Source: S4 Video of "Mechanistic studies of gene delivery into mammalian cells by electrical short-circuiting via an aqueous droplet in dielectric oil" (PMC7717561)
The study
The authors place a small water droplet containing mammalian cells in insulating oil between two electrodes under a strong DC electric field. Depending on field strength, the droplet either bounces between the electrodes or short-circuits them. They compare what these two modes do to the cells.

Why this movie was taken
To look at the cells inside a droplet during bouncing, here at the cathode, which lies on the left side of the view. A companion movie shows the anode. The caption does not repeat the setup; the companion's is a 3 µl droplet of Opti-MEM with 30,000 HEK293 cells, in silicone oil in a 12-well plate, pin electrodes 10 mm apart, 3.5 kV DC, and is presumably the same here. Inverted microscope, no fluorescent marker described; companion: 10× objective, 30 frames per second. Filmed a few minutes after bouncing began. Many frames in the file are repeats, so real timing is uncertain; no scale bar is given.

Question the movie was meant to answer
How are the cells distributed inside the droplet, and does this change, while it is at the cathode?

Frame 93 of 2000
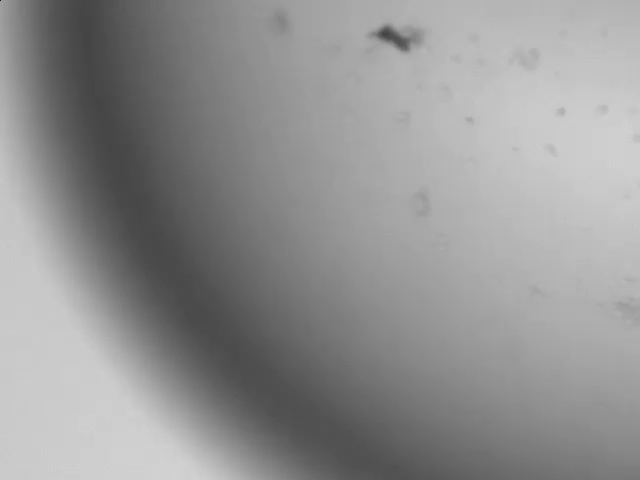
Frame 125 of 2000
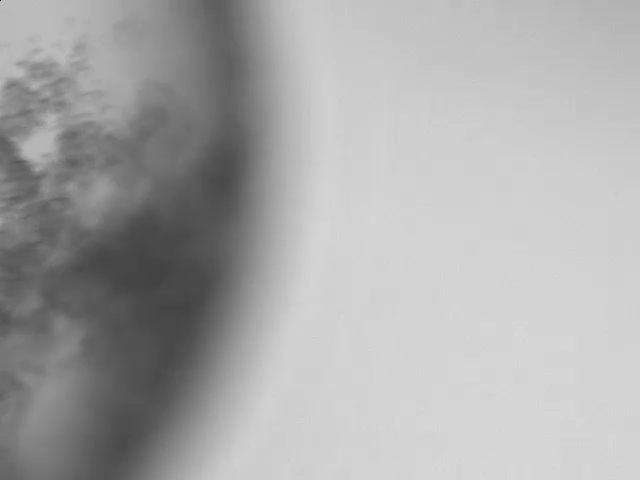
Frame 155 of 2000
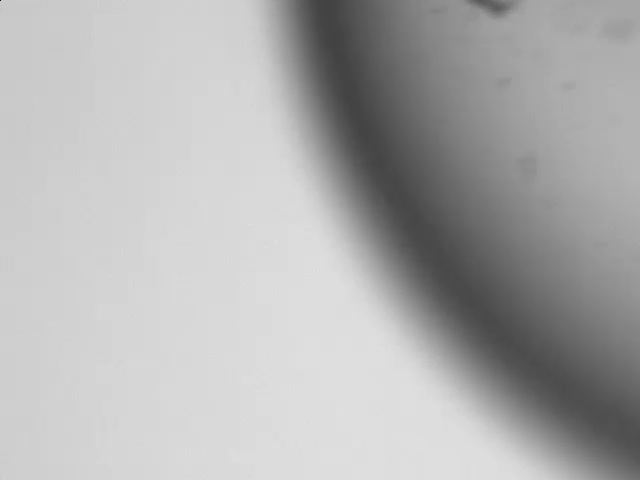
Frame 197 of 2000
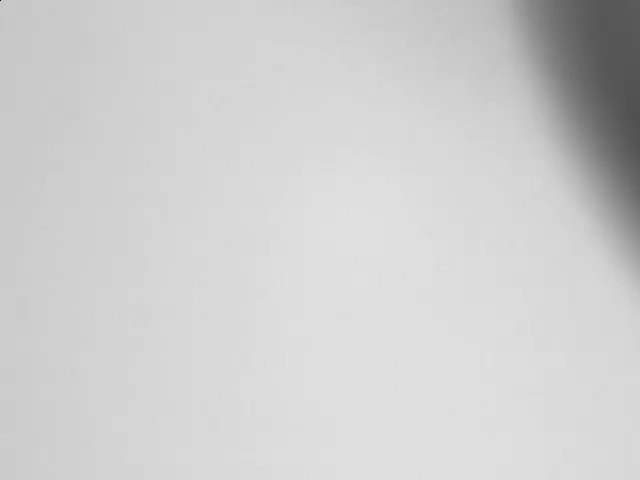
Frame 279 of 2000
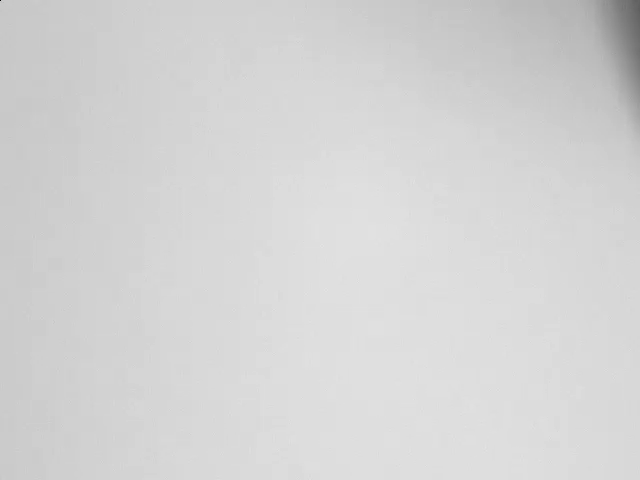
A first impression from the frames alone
The whole cell-bearing layer, not only the aggregate raft, ratchets round in one direction with each bounce. Seen: compared at similar stages of arrival (236, 366, 732, 862), the lobes turn progressively in the same sense, by about 2-2.5 degrees per visit in the earlier notes. The line joining the ragged clump to the ring-like body, far from the raft, also tilts the same way between frames 93 and 340, by roughly 5-6 degrees over two bounces (a rough reading from the contact sheets). Objects not attached to the raft therefore appear to share the turn, which suggests that the contents or the whole droplet rotate rather than the raft rolling alone. Established: purely reversible viscous flow should cancel when the droplet retraces the same path and shape, whatever its speed on each leg. Inference: some cycle asymmetry is needed, such as off-centre contact torque at an electrode, a path that is a loop, droplet shape that differs between legs, inertia of the inner fluid, or an electrorotation-like torque. This steady stirring is not mentioned in the background.

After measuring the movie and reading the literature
Bouncing droplet's contents turn one way every bounce
In one recording of a cell-filled water droplet bouncing between electrodes, its visible contents, big clumps and isolated specks alike, were turned about 2 to 4 degrees further clockwise at each of 15 successive returns, and in the companion recording they turned the opposite way.

What the movies cannot tell comes first. Neither shows the droplet without bouncing, with polarity or pin offset changed on purpose, or with a marked interface. Why the contents turn is untested.

That they turn is clear. The movie follows a water droplet full of cells past a microscope as it bounces between two pins, returning about every 125 file frames. From each inbound pass to the next, the contents had turned clockwise in 15 of 15 cases, by 2.55 degrees on average and about 38 in all once matched for phase. Of 14 outbound pairs, the 11 that could be fitted agreed. The method recovered imposed turns of 0 and 2.3 degrees, and the path direction shifted by under 2 degrees, so camera rotation is excluded.

The reader's main claim was that detached objects share the turn. In the six visits with enough specks, they turned in the raft's direction in six of six and within about half a degree of it in five; in the sixth they turned more, 3.5 against 2.3 degrees. The line from the ragged clump to the ring-like body turned by about 3 degrees in three of three bounces. Small, consistent offsets between specks and raft show that the motion is close to rigid but not exactly so.

The turn is not centred on the droplet: its still point lies about half a radius toward the anode side in 12 of 12 pairs. This does not carry over cleanly to the companion movie, where the offset is small and scattered. A swing within each bounce is suggested, but much of it is shear and one step contradicts it, so I do not rely on it.

The companion movie at the anode turns by a similar amount, 2.04 degrees, in 14 of 14 fitted pairs, but anticlockwise. The sense is therefore not universal. A local asymmetry such as an oblique path or off-centre contact would explain this, as would a mirrored display or other undocumented differences; a slow drift independent of bouncing also remains possible.

The passages read in the source paper, with Figs 1 and 2, report cells gathering at the anode side and no turning. The nearest opened paper, PMC9025259, reports internal convection and mixing in droplets bouncing by contact charging. What remains as new is the measured, one-way turn per bounce in two recordings: a physical effect, real but of modest interest.

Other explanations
1. Raft rolls alone. Against: specks turn too, 6 of 6 visits, clump-ring line 3 of 3. ~0.03.
2. Camera, readout or path artefact. Against: controls recovered, slope change ~1.7 deg, same sense in both travel directions. ~0.02.
3. Whole droplet with its interface turning about a tilted axis, versus an internal eddy under a still interface. For a solid turn: near-rigid motion and steady off-centre still point in S4. Against: 6 of 6 small residuals between groups, shear, and the smaller, scattered offset in S3. Not separable; about even.
4. Quincke-type electrorotation. Described for R/S<1, poorly conducting droplets; the source treats its saline droplet as a conductive sphere. ~0.03, by argument only.
5. Steady drift that would run without bouncing (uneven raft weight, electro-osmosis, convection). Not tested; ~0.25.
6. S3 and S4 differ by mirrored display, which would make the opposite sense trivial. No evidence for it, not excluded.

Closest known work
Nearest: PMC9025259 (opened, keyword passages and results). Droplets bouncing by contact charging between electrodes; visualises mixing and reports internal convection. Same: bouncing stirs the contents. Left as new: a measured net turn per bounce, its constancy of sense within a recording, and sharing between aggregates and specks. PMC4674099 (opened, keyword passages) and PMC9780946 (opened, keyword passages): periodic droplet motion, no rotation in those passages. PMC7603096 (opened, keyword passages): Quincke rotation of droplets, a different regime. PMC10162562 and PMC9003051: not opened, seen in search lists. Seven searches of the open literature; closed papers on contact charging not reachable.

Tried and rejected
Feature-detector registration unavailable; patch matching used instead. A first mosaic script gave no output. Two-rim circle fits had rms 8-16 px, 52 in one visit; left-rim fits (0.4-0.6 px) replaced them. Fixed 124-frame spacing let phase drift, giving disagreeing late values (inbound 1.4, outbound ~4 deg); phase matching narrowed this, although outbound matching stayed imperfect. Failed fits left out of all counts: S3 1545-1669 (-11.3 deg, 6 points; a check, so its total is not used), S4 outbound 1757-1881 (-20.5 deg, 4 points), five inbound-to-outbound links on 4-5 points, three S4 outbound and one S3 pair with no fit, three S3 centre fits. Cathode-versus-anode split of the turn not possible: most of the cycle is out of view.

